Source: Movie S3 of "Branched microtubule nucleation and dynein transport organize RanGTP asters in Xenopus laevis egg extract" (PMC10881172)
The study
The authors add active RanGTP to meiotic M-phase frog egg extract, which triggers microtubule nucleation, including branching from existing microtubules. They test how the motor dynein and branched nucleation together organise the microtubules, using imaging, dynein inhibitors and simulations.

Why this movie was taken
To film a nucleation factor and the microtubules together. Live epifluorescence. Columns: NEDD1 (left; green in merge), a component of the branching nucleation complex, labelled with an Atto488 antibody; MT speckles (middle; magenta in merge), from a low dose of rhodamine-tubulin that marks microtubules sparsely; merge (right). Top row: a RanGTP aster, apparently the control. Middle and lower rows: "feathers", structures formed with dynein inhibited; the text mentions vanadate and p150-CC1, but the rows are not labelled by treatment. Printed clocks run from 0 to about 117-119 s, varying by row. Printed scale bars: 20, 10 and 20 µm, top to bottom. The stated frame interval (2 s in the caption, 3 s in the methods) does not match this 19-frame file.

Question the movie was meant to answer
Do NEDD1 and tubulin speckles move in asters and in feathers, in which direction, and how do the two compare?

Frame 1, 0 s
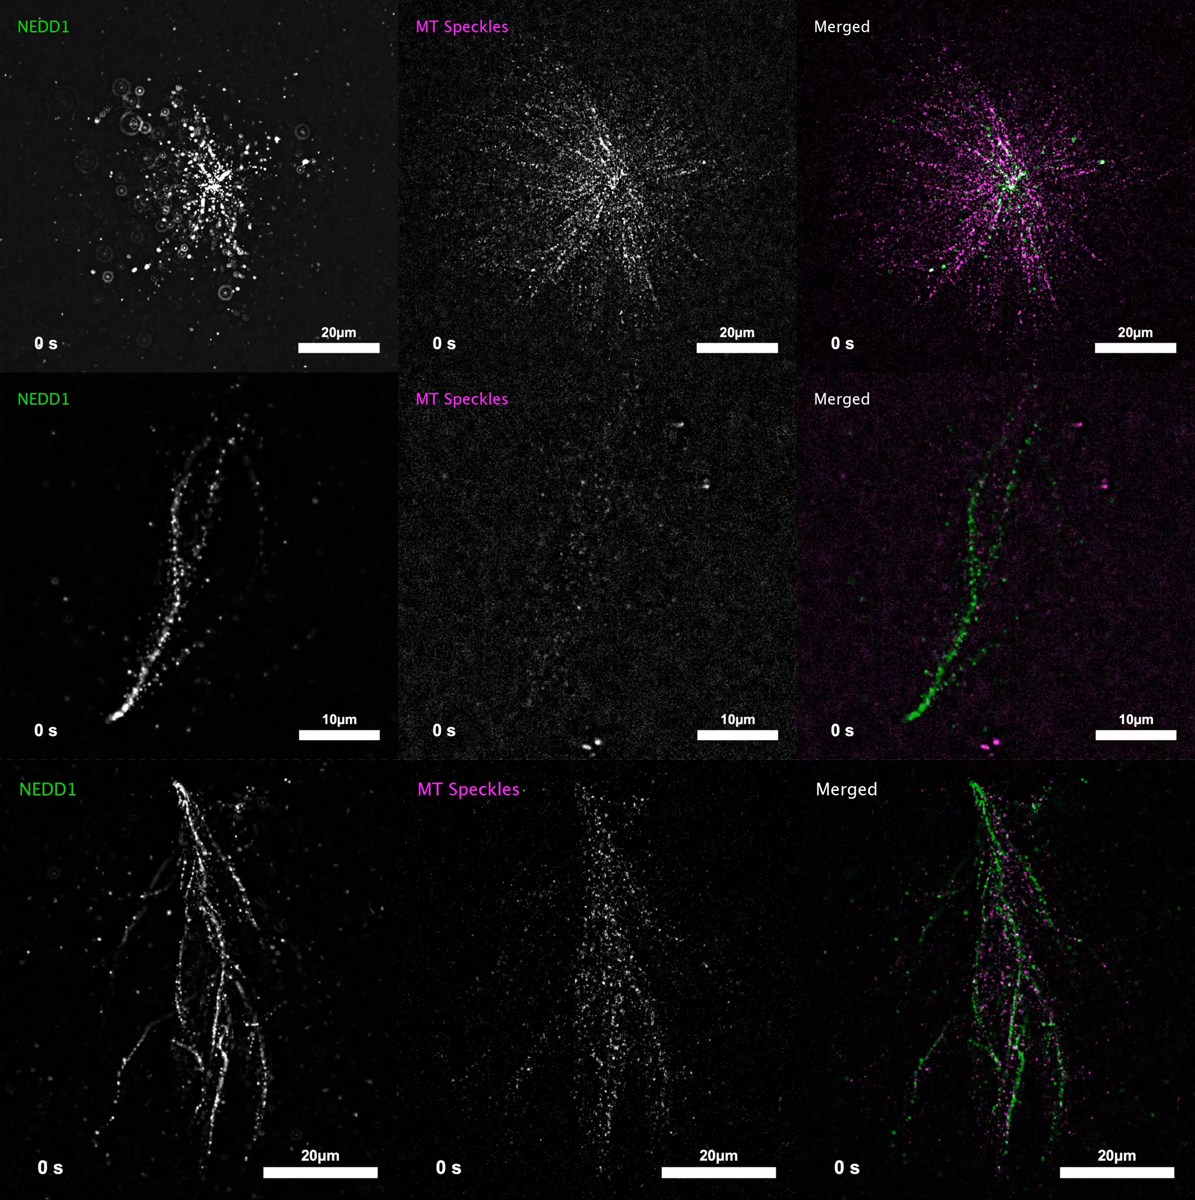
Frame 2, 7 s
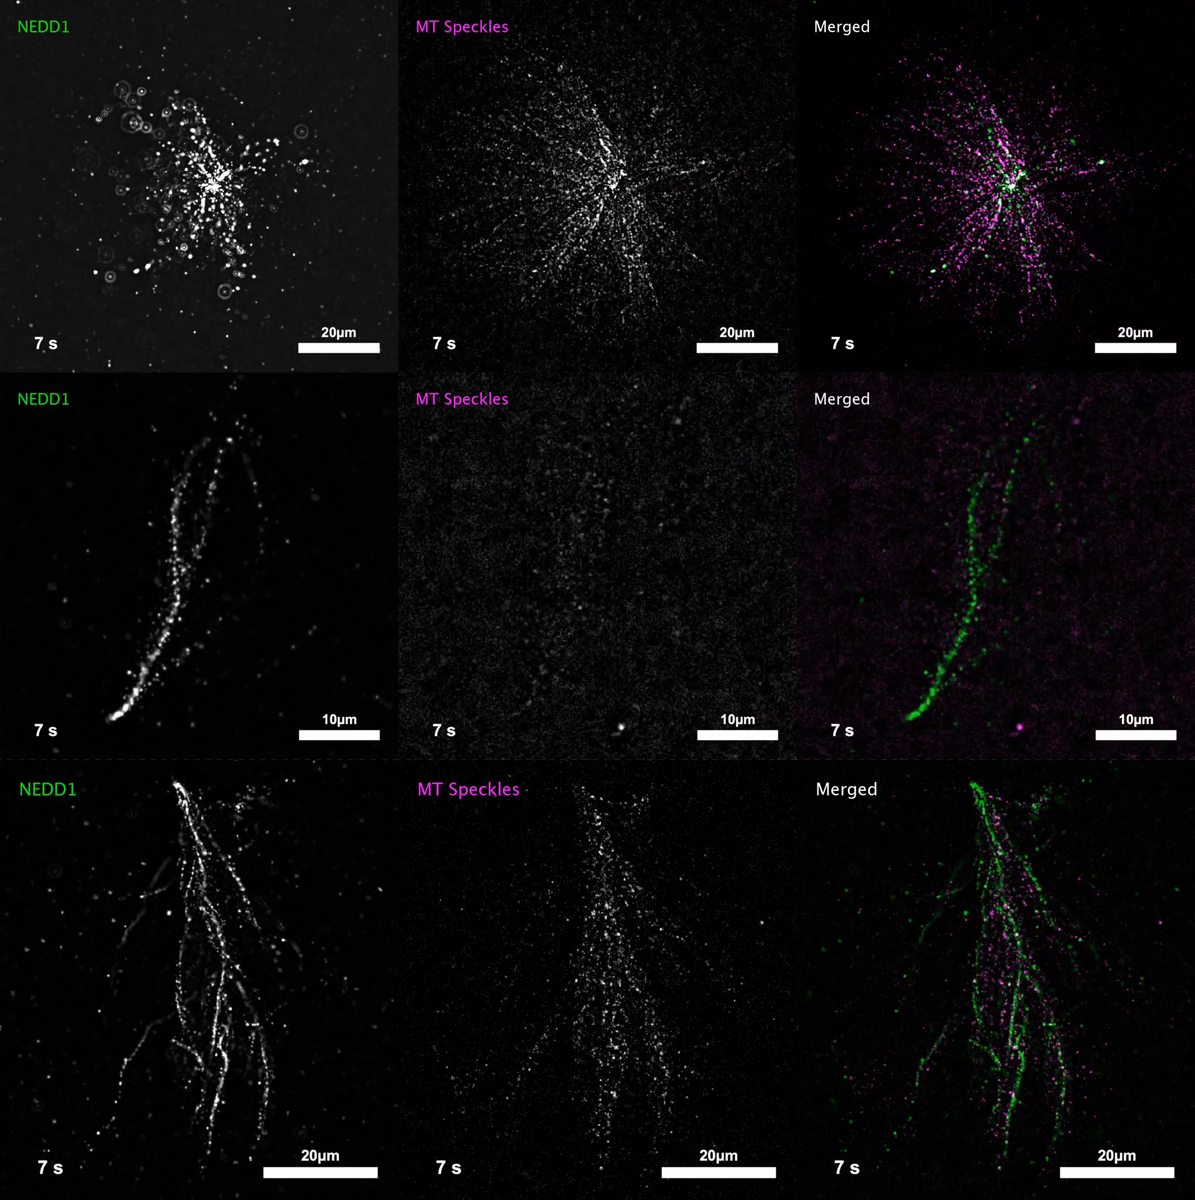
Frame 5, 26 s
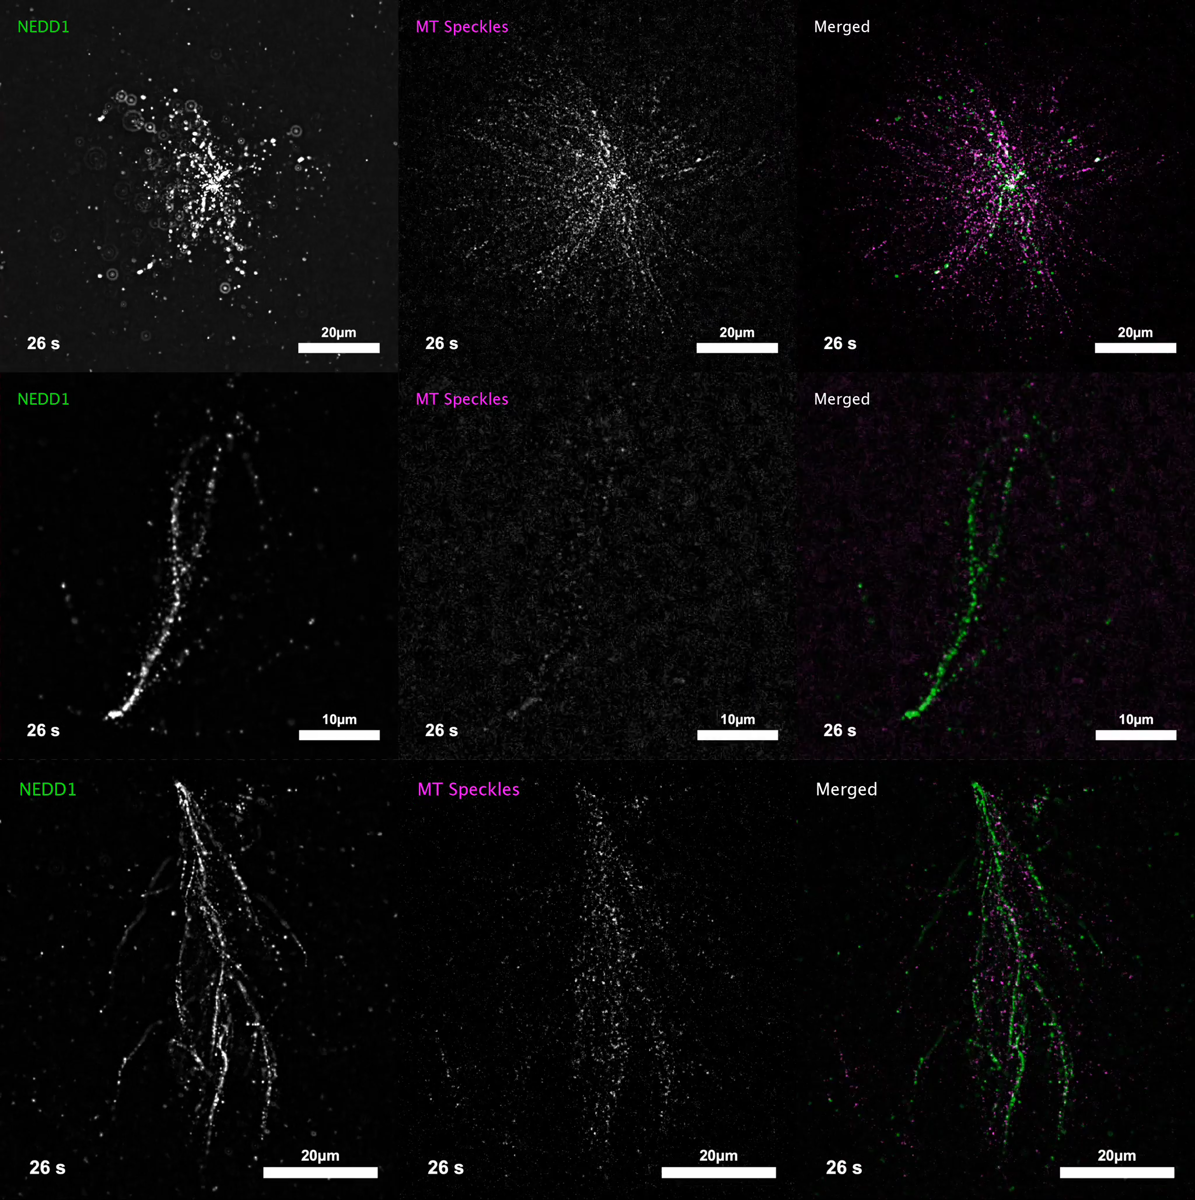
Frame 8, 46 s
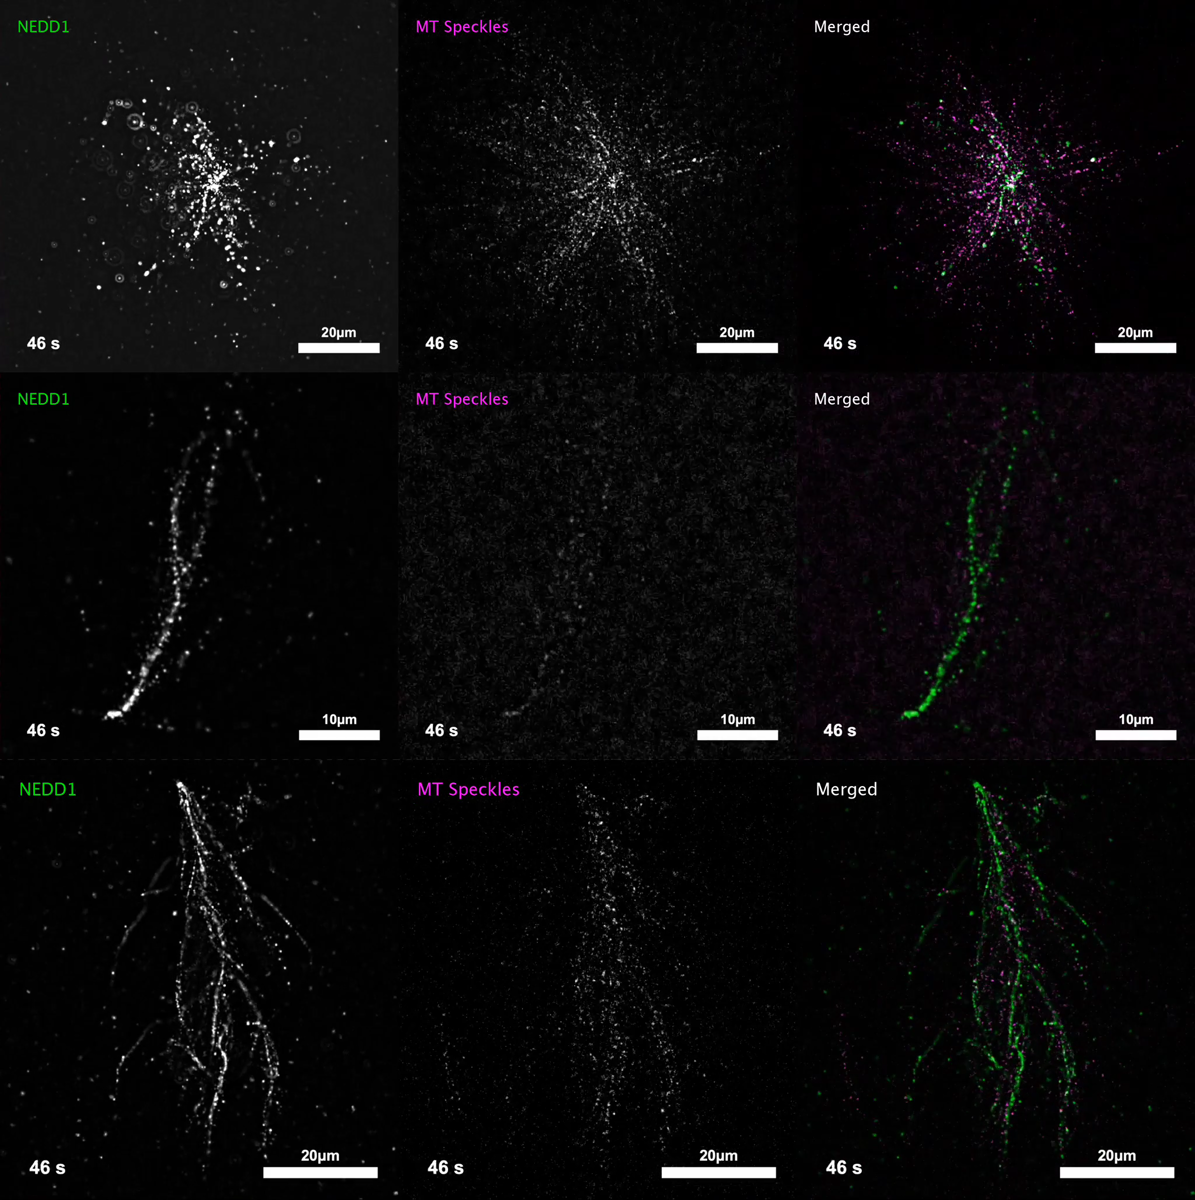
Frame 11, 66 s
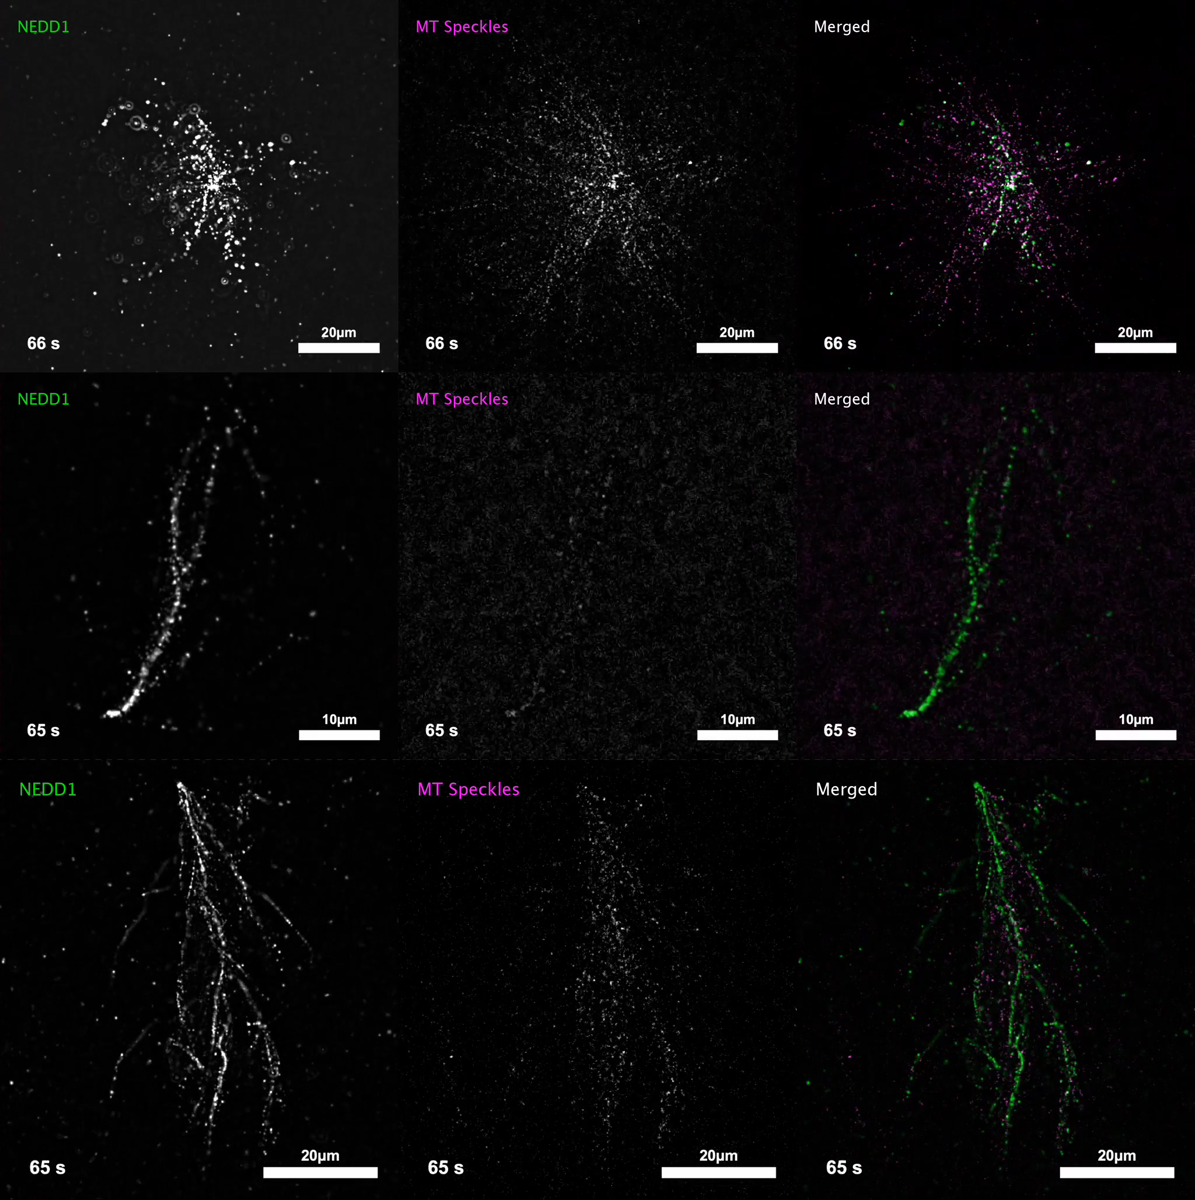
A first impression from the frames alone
The aster's inward speed rises with radius, as if the whole network contracts. The frames show NEDD1 puncta and tubulin speckles moving inward together. My measurements gave about 0.7 µm/min within 10 µm, 1.2 to 1.4 at 10 to 20 µm and about 2 at 20 to 30 µm, a nearly constant strain of 9 to 10% per minute. Established knowledge: dynein pulling each microtubule toward a fixed pole would tend to give a more uniform speed, whereas crosslinkers and motors spread through a network give a speed that grows with distance. Inference: dynein acts on minus ends throughout the arms, because branching scatters those ends, rather than mainly at the focus.

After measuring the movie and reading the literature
Aster microtubules move inward more slowly near the pole
In two frog-egg asters the material drifts inward faster far from the centre than near it, rising less than in proportion to distance, and the paper already plots this slowing for dozens of asters.

What cannot be tested comes first: neither the movies nor the paper vary branching or crosslinking while measuring the speed profile, so the cause of the profile is inference throughout.

In this RanGTP aster, NEDD1 puncta and tubulin speckles creep inward, faster further out. NEDD1 runs 0.42, 0.92, 1.18, 1.61 and 1.80 µm/min in successive 5 µm rings to 25 µm; tubulin 0.47, 0.82, 0.95, 1.19 and 1.55. The rise to 20 µm holds in 4 of 4 quadrants for both channels, and NEDD1 shows it in both halves of the movie. The tracker recovers synthetic uniform and static fields. Movie S2's aster shows the rise too, making 2 of 2 asters, while the 2 feathers are nearly static; Fig. S3 appears to show the same feathers, under vanadate and p150-CC1.

The constant strain does not hold in the main aster. Speed per radius falls about threefold, and between 2 and 25 µm the power-law exponent is 0.71 (0.59-0.82) for NEDD1 and 0.58 (0.41-0.76) for tubulin, where proportionality needs 1. A true plateau is not established by this movie alone: without the sparse rings beyond 25 µm, an offset line fits as well, and better for tubulin. Movie S2 goes further against my reading: to 16 µm it is close to proportional, and a saturating curve gains only 1 to 10 AIC units. Projection of a uniform 3D speed also fits, but needs puncta 13-16 µm off-plane in a sample about 20 µm thick, with focus and puncta sharp together.

The paper already reports the observation. Its text says speed correlates with pole distance, that complexes slow near the centre, and that dynein inhibition severely reduces this. Fig. S5B,C plots it for 45 NEDD1 and 26 tubulin control asters and both inhibitors. Control curves rise steeply to about 10 µm and then bend; inhibited curves are low and nearly flat, with a small residual correlation under p150-CC1. This aster is Fig. 3F.

Dynein acting on scattered minus ends is the authors' model and is built into their simulation; the profile is compatible with it but does not prove it. The nearest contraction paper found superlinear speeds in taxol-stabilised networks, unlike the sublinear one here. A gel-like contribution near the pole is not excluded. The gradient is real, the constant strain is not supported in the filmed aster, and the finding is in print.

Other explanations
1. Whole-network contraction with speed proportional to radius (about 20%, mostly as a contribution in the inner zone). FOR: Movie S2 from 2.5 µm is fitted almost equally by a line through zero; speed keeps rising to 20-25 µm in the main aster; within-track slowing matches a linear profile. AGAINST: main-aster exponents exclude 1; Fig. S5B bends over at about 10 µm in pooled asters, which is the first reader's own refutation. The decisive tests (graded inhibitor with fitted profiles, reduced branching) cannot be run from these files.

2. Projection of a uniform 3D speed in a thick squash (about 10% as the main cause). FOR: it fits as well as a saturating curve (AIC -291 NEDD1, -186 tubulin) and defocus rings show off-plane puncta. AGAINST: it needs depths of about 16 and 13 µm in a sample of about 20 µm, while focus and tracked puncta are sharp together. No z-stack is available to test it.

3. Stage drift, bulk flow or unbound spots (about 10%, mainly for the outer bins). FOR: non-radial outer motion. AGAINST for the inner rise: fixed focus, all quadrants agree.

4. Linking bias near the focus (under 5%). AGAINST: synthetic fields recovered; this test used NEDD1-like images only, so it is weaker for tubulin.

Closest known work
PMC10881172 (source, opened): the same observation, including this aster, with both inhibitors. Left over: only that the profile in one aster is sublinear, already visible in Fig. S5B.
PMC4764591 (Foster 2015, passages opened): dynein-driven contraction of taxol-stabilised extract networks, speed rising superlinearly with distance from the network's centre; here sublinear, in a single RanGTP aster.
PMC7759381 (Pelletier 2020, passages opened): interphase asters deform as a gel with about 20% speed differences across the aster; different state and geometry.
PMC11812572 (not opened, search abstract only): NuMA with dynein carries minus ends as cargo; mechanism only.

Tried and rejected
Tracker bias: rejected for NEDD1-like images. Quadrant and time splits: rise persists. My first statement that a saturating curve is far better: narrowed, since the advantage over an offset line vanishes when the sparse bins beyond 25 µm are dropped, and is small in Movie S2. Projection model: fits but needs an implausible depth. Within-track deceleration: does not discriminate. Simulation S6: 150 noisy segments, moving centre, not counted either way. Movie S2 overlay was inpainted; zero-speed spots at 18-20 µm, probably overlay, were excluded.

